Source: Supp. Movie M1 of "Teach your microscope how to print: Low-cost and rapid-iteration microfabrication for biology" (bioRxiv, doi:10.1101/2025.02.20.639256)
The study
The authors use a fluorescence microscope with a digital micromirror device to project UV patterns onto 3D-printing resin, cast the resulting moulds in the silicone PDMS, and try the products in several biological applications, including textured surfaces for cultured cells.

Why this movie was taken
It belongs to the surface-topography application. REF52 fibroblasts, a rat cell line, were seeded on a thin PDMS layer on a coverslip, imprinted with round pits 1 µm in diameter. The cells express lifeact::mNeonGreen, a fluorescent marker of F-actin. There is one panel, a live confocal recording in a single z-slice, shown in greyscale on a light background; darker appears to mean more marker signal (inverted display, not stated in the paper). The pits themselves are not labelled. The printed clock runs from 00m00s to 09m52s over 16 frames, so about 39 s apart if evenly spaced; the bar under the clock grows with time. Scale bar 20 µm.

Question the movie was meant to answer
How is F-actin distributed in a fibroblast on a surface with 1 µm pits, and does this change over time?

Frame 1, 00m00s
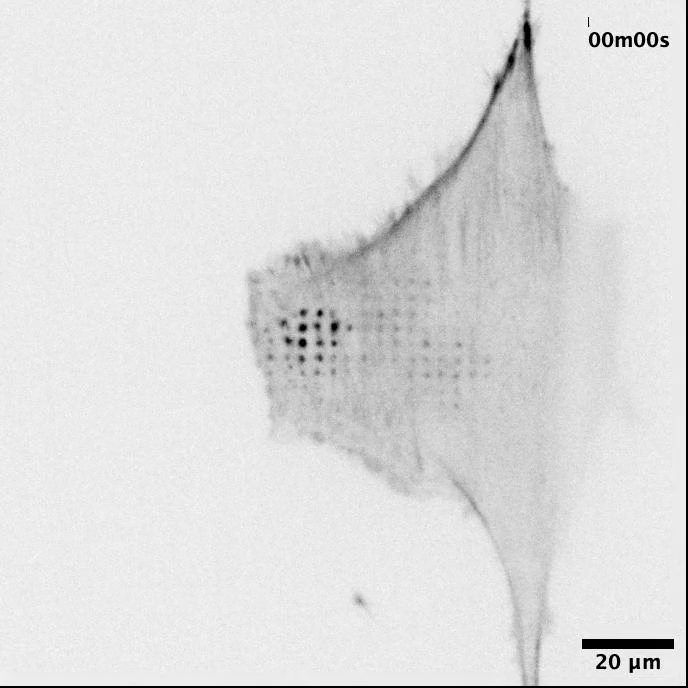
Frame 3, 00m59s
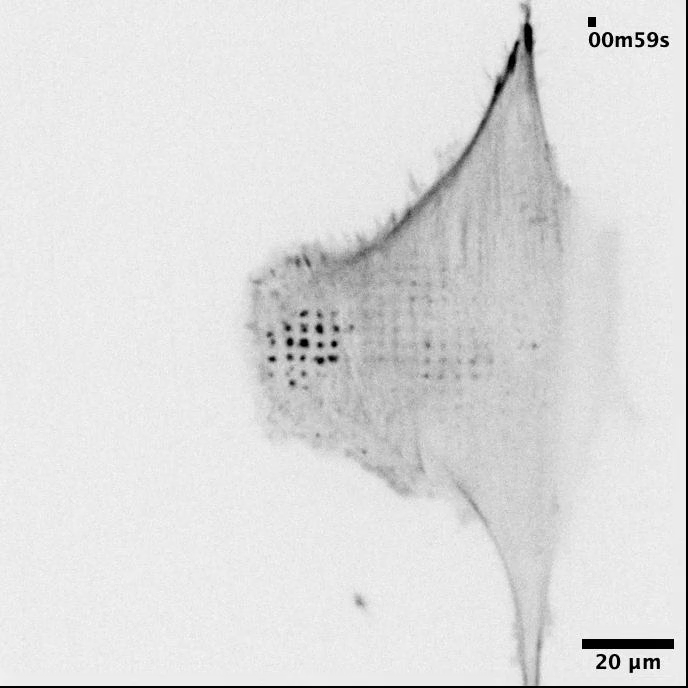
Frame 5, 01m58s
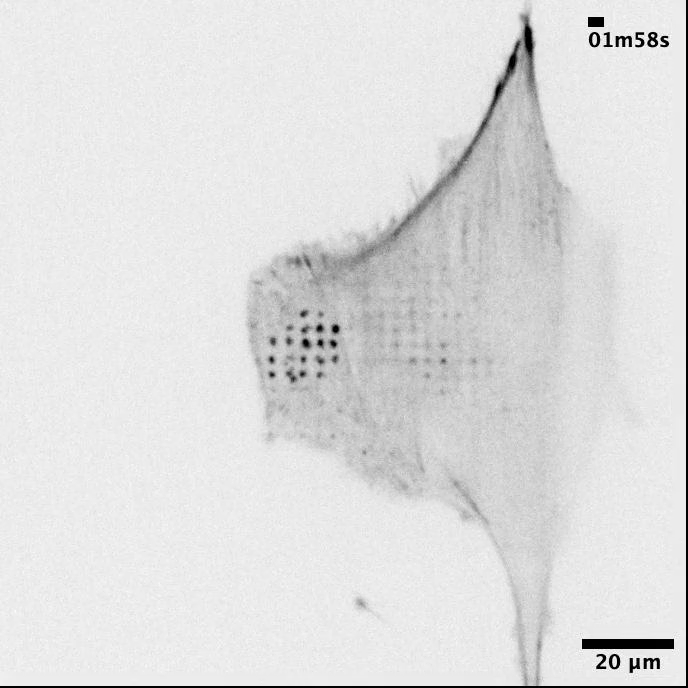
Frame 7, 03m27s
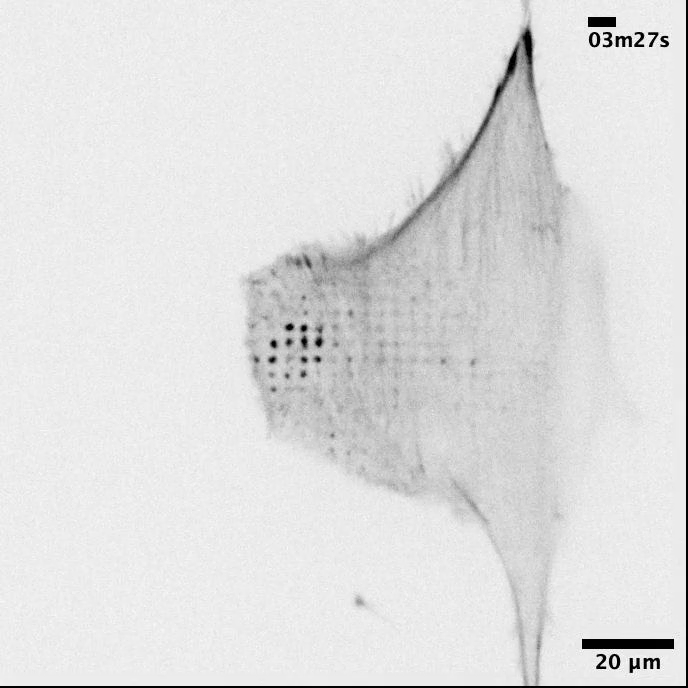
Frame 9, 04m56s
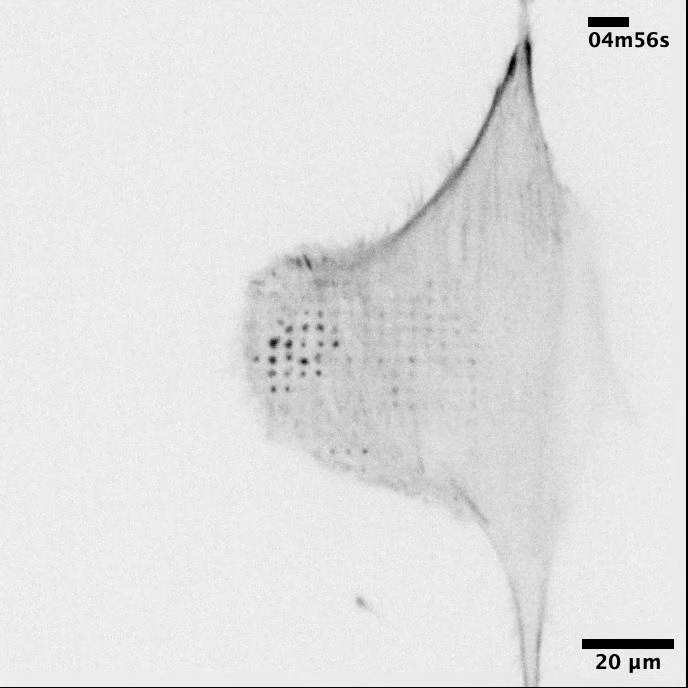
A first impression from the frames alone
The zone that allows strong loading moves outward across a fixed lattice as the margin advances. Seen: at 00m00s the strongest sites lie in the columns that later form the inner border. By 09m52s those columns are mostly faint, and the strong sites lie about two columns (roughly 7 µm) farther out. The sites themselves stay on fixed positions. The margin advances 3–7 µm over the same period, so the patch roughly keeps its distance from the edge. Inference: the pits supply fixed positions, while a cell-frame signal tied to the edge (for example Rac, PI(3,4,5)P3 or close membrane contact) decides which pits may assemble actin. The pits would then act as a stationary readout of a moving signalling zone.

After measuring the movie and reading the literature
Actin-filled pits shift outward as the cell advances
In one fibroblast, the group of pits filled with the most actin moves outward by about one row in ten minutes while the cell edge creeps forward by a similar amount, but the two are not matched place by place, and what links them is unknown.

A fibroblast on a lattice of 1 um pits fills only a small patch of them strongly with F-actin, a little behind one advancing margin. The first reader said this patch moves outward with the margin, so that the pits report a signalling zone tied to the edge. This rests on one pit cell over ten minutes, with no z-stack, retraction, pit label or signalling marker; the mechanism cannot be tested.

The movement is there but smaller than stated. The lattice holds still to about one pixel after frame 1. The signal-weighted position moves outward about 3 um, one column, not two. The innermost column falls from 29% to 6% of patch signal and an outer one rises from 10% to 23%, but the second innermost is still the strongest at the end. Overall signal halves, which cannot move signal between fixed sites, and the rear lattice shows no trend. Independently fluctuating pits do not reproduce the slope; a patch that drifts as a correlated whole sometimes would (p 0.0005 to 0.056).

The margin advances 2.6-2.9 um on average, keeping a gap of roughly 12-15 um, depending on edge threshold. Distance to the mean edge predicts held-out loading better than fixed pit identity in both time directions (R2 0.46 against 0.21; 0.65 against 0.41). But with trends removed the correlation is weak (0.06-0.25), and rows where the edge advanced most are not those where the patch shifted most. Row-by-row edge distance predicts less well than the mean edge, though averaging also reduces measurement noise. Local edge control is therefore not shown.

Movie M2, on 5 um pillars, supports the general idea in both of its cells: over 46-61 frames, about a minute apart, the lit pillars travel 38 and 55 um while the fronts travel about 34 and 50 um, at gaps of 8-11 um. The paper already plots this, with a temporal colour code in Fig. 2C and a sentence on leading-edge patches engulfing pillars. Figs 1, 2A and S6 show the pit cell only as stills, and the shift is not described.

The nearest known behaviour is the podosome cluster of migrating myeloid cells, which gains members at the front and loses them at the back (PMC3037472). Whether the pit structures are podosome-like is unknown.

My reading is that fixed sites fill transiently within a front-biased zone (about 75%): a modest new example of a known kind. Several pit cells, including retracting ones, with z-stacks, would decide whether the zone follows the local edge or moves as a block.

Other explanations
1. Chance drift of a spatially correlated patch, unrelated to the edge (about 18%). For: one cell, ten minutes; two trends correlate by default; p up to 0.056 in the correlated null; weak detrended correlation. Against: site trend versus x rho -0.71 over 29 sites; 2 of 2 pillar cells keep their patch near the front, with positive detrended correlation.
2. Focus or tilt: inner pits leave the z-slice and outer ones enter (about 10%). For: single slice, signal halves. Against: rear lattice shows no centroid trend; outer columns gain in absolute terms to mid-movie while inner ones fall. Not excluded.
3. Bleaching or display scaling (under 3%): cannot move a normalised centroid between fixed sites.
4. Stage drift or retrograde carriage (under 2%): lattice phase fixed; flow would go inward.
5. Permanent pit differences: rejected as a full explanation (map correlation 0.87 at lag 1, 0.44 at lag 15), but fixed identity alone still gives R2 0.21-0.57 and 5 of 12 top sites persist.
6. Ageing: each pit's actin has a finite lifetime and new pits load as mature lamella covers them. Not separable here from a moving signal zone; a mechanism within the best explanation.

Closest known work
Nearest: PMC3037472 (opened; review). As leading edges of dendritic cells, macrophages and osteoclasts protrude, new podosomes form at the front of a cluster and those at the back disassemble; the cluster sits at the lamellipodium-lamella interface. Same: front gain and rear loss of actin puncta behind an advancing edge. Differs: myeloid cells, self-organised puncta, no pits. Left as new: the same pattern on a fixed 1 um pit lattice in one fibroblast, with whole-patch rather than row-by-row matching to the edge.
PMC4364673 (opened in part): topography and wounding induce Src/cdc42-dependent podosomes in rat smooth-muscle cells, at the leading edge after wounding; walls, not pit lattices.
PMC9092214 (opened in part): on nanoridges actin nucleates independently of cell polarity, with waves biased by the field; neutrophil-like cells.
PMC12864879 (opened in part): nanoscale curvature recruits FBP17/N-WASP/Cdc42 and nucleates actin; features under 500 nm, no moving zone in the passages read.
PMC8443752 (opened in part): lifeact and vinculin on nanopillars; distance-to-edge maps of focal adhesions.
PMC7140849 (listing only, a check, not opened): theory of curvature-driven actin waves and podosomes.

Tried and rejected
Corrected on re-check: my first block-versus-local comparison used a shift fitted on the test frames, and its range was too short for early frames. It was replaced by edge-based predictors with no fitted shift, in both time directions; the ranking held. My independent-site null was too lenient; the correlated null weakens the result to p 0.056 at worst.
Lowest edge threshold (3) gave no edge advance. Raw phase correlation was unstable, so lattice phase was used. First M2 front measurement failed for the left cell because the cells merged in the mask; redone with a restricted region. After about frame 62 of M2 the right cell's lit pillars fall back, but it is too dim to use as a retraction test. Ten literature searches listed no paper tracking a pit lattice against a moving edge; older subscription papers could be missed.

